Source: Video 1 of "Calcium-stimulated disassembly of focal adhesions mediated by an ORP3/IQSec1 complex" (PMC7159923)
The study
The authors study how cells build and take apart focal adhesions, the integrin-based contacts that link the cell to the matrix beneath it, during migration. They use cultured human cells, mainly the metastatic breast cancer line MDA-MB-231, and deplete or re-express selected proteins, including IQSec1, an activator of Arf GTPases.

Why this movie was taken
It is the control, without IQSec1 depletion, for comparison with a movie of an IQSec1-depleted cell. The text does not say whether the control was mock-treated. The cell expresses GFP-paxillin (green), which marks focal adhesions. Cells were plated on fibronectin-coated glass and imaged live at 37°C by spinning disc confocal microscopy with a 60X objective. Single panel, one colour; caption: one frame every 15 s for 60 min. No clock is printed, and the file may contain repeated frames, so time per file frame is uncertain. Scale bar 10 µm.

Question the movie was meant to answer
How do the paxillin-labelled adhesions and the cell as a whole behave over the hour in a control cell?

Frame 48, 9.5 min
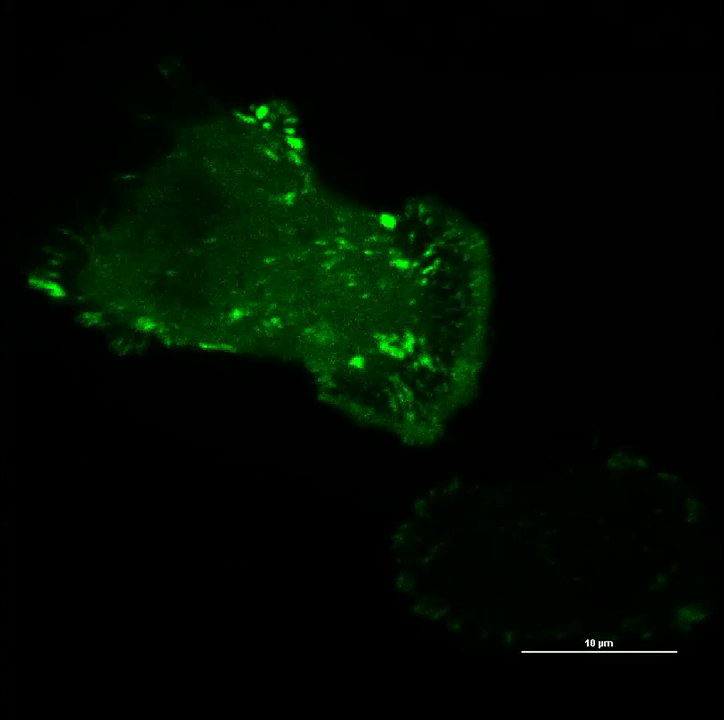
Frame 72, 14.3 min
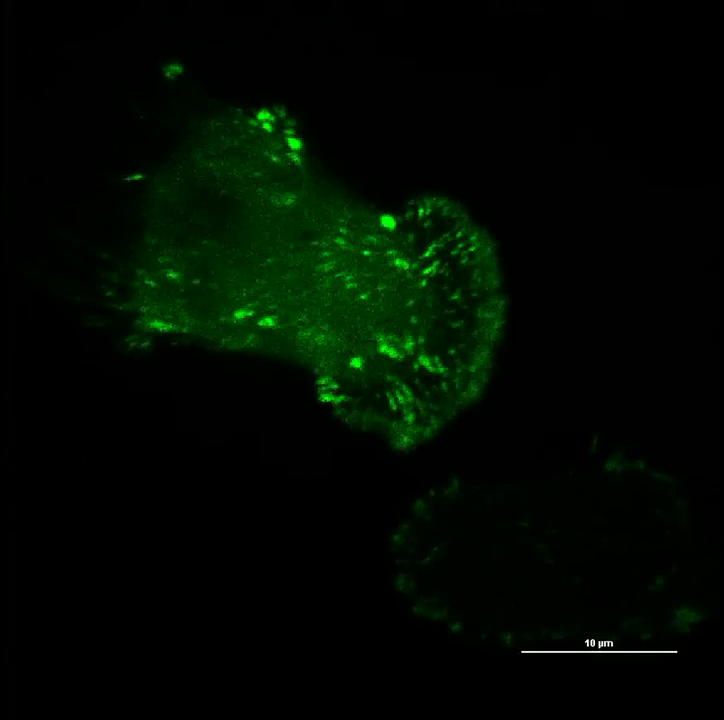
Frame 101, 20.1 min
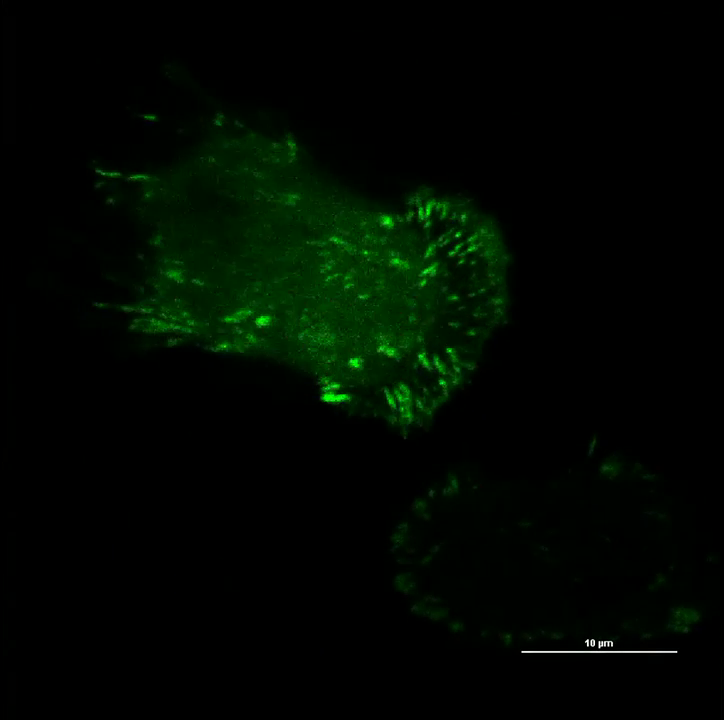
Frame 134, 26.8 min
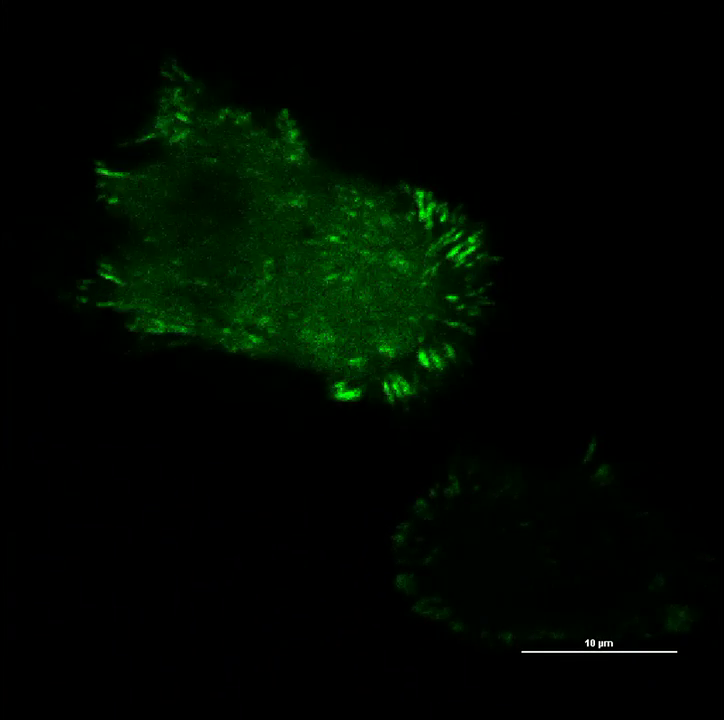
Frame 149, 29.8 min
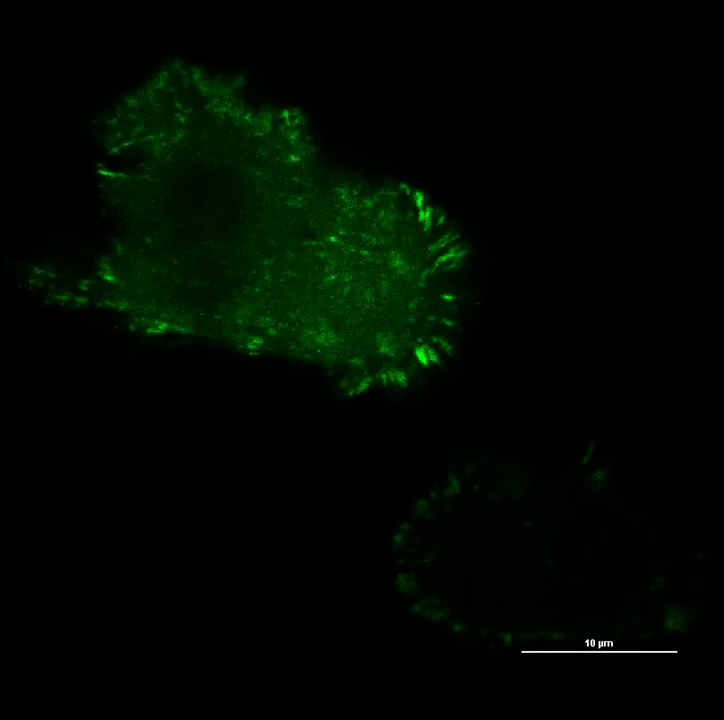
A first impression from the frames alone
The reversed cell grows back to the two places where its old rear had been attached. Seen: as the rear withdraws (about 12-17 min), an isolated paxillin spot stays outside the upper rear margin and a faint trail remains at the tail. When protrusion restarts, the upper corner extends at about 25-27 min to approximately the position of that spot. The narrow tail process extends at about 28-30 min to approximately where the tail adhesions sat at 0-9 min. The notes describe both protrusions and mention possible retraction fibres, but do not say that the new protrusions return to the old attachment sites. Known: rounded cells can respread along retraction fibres after mitosis. Inference: surviving fibres, residual integrin clusters or fibronectin altered by the cell may choose where the new front forms. Reversal would then be guided by the cell's own adhesion history rather than only by Rac or tension competition.

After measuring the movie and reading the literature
Reversing cancer cell regrows where remnants stayed
In one crawling breast cancer cell that turned round, the first regrowth at the old rear tended to refill ground where faint strands and a paxillin spot had stayed behind, but two similar places were refilled only much later and one new lobe spread well beyond the old ground.

What the claim needs and lacks comes first. Guidance by a cell's own strands needs many reversing cells, a membrane and integrin label, and fibre cutting. None can be had here: this is one cell. The one repeat I could measure, Video 6, came out against it in 8 of 9 tests.

A crawling cell that lets go of its rear usually leaves thin membrane strands, retraction fibres, tied to the glass. Did this cell, on turning round, grow back along such ties?

The return itself is real, at 2 of 2 named sites. The field does not drift. The isolated paxillin spot persists, dims and brightens, and keeps a thin visible link to the cell; a lobe reaches it at about frames 131-136. At the tail, bright adhesions are gone by frames 62-68, leaving faint streaks, and a process is back at the old tip by 148. The file holds about 100 distinct images, so minutes are nominal.

Returning to a former rear is partly inevitable, so I compared places equally far from the retracted margin. Signal left at frames 72-86 predicted early refilling: AUC 0.95 at frame 137, 0.87 at 168, and 0.79-0.84 within the old footprint. It beat every rotation around the margin at two thresholds; at the lowest, three of four frames gave p=0.061. Old adhesion positions added little, 22 of 33 refilled by frame 158 against 59% of other old ground. New adhesions were not nearer old ones in 7 of 8 tests; a match at the tail tip also appeared in a control window.

The limits matter. Of six old sites, two with similar residue were refilled only at frames 209 and 236. The upper lobe overshot: by frame 201 only 34% of its gain was old ground. In Video 6 a membrane probe shows fibres, and one tail re-expands over them by eye, but most fibre arrays stay unfilled. So remnants mark where early regrowth went in this cell. That they are fibres, guide growth, or outweigh Rac or tension is untested; a rear merely thinned below detection would look similar.

The source paper uses the movie as its motile control; I found no mention of return in its searched text, Figure 1 or the reporting form. The nearest work, PMC10920918, filmed cells respreading over their own still-attached retraction fibre and putting paxillin on its integrin. PMC8257581 and PMC7614879 are relatives. What is left as new is one more example, in another cell line, with a measured correlation.

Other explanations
1. The rear never fully left: a thin lamella below the display threshold refills with cytoplasm (about 45%, overlaps with the best explanation). For: residue above background at both sites; the upper spot never disappears. Against: the tail falls to 1 grey level by frames 124-130 and fresh adhesions then appear outward. Not separable without a membrane label.
2. Geometry only: an expanding rear re-enters its old footprint (about 25% as sufficient). For: old adhesions refill hardly more than other old ground. Against: residue predicts inside the footprint and footprint alone does worse.
3. Ligand or matrix laid down or altered by the cell (about 15% as main cause). Untested; matrix not imaged.
4. Placement by cell-wide Rac or tension, landing sites incidental (about 20%). For: broad overshoot, late lower-left sites. Against: landing on an isolated spot and the tail trail. Untested.
5. Artefact (below 5% for the return). No drift. Codec ghosts could add to the 1-4 grey-level tail trail, and so to the residue predictor, but not to the upper spot (8-53) or the new adhesions (above 40).

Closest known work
Nearest: PMC10920918 (opened; Nat Commun 2024). A migrating cell respreads across a beta5-integrin scaffold in a retraction fibre it made earlier and is still joined to; paxillin is deposited on it (Fig 6a-c, Movie 3; 15 adhesions, 3 experiments), said to aid respreading over previously occupied area. Same event, marker and proposed mechanism. Left as new: one spontaneously reversing MDA-MB-231 cell, and residue measured as a predictor of early refilling; this is weaker evidence than theirs, without integrin label.
PMC8257581 (opened): MDCK cells leave long-lived footprints that attract them back and set reversals; matrix deposition, hours.
PMC7614879 (opened): daughters respread along mitotic retraction fibres to reoccupy the mother's footprint; mitotic.
PMC10431708 (listing only): fibroblast membrane tracks guide cancer cells; another cell's tracks.

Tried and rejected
Old adhesion positions as predictor: hardly better than footprint, 24 of 33 refilled at frame 168, 0.73 vs 0.71. Re-use of exact adhesion points: negative in 7 of 8 nearest-peak tests, positive at the tail tip but matched by the control window. Drift: excluded. Threshold dependence: weaker at 8, three of four frames p=0.061. Repeat in Video 6: 8 of 9 tests not significant; the one at p=0.015 is not relied on. Steering by all remnants: rejected by 2 late sites of 6 and the upper overshoot.

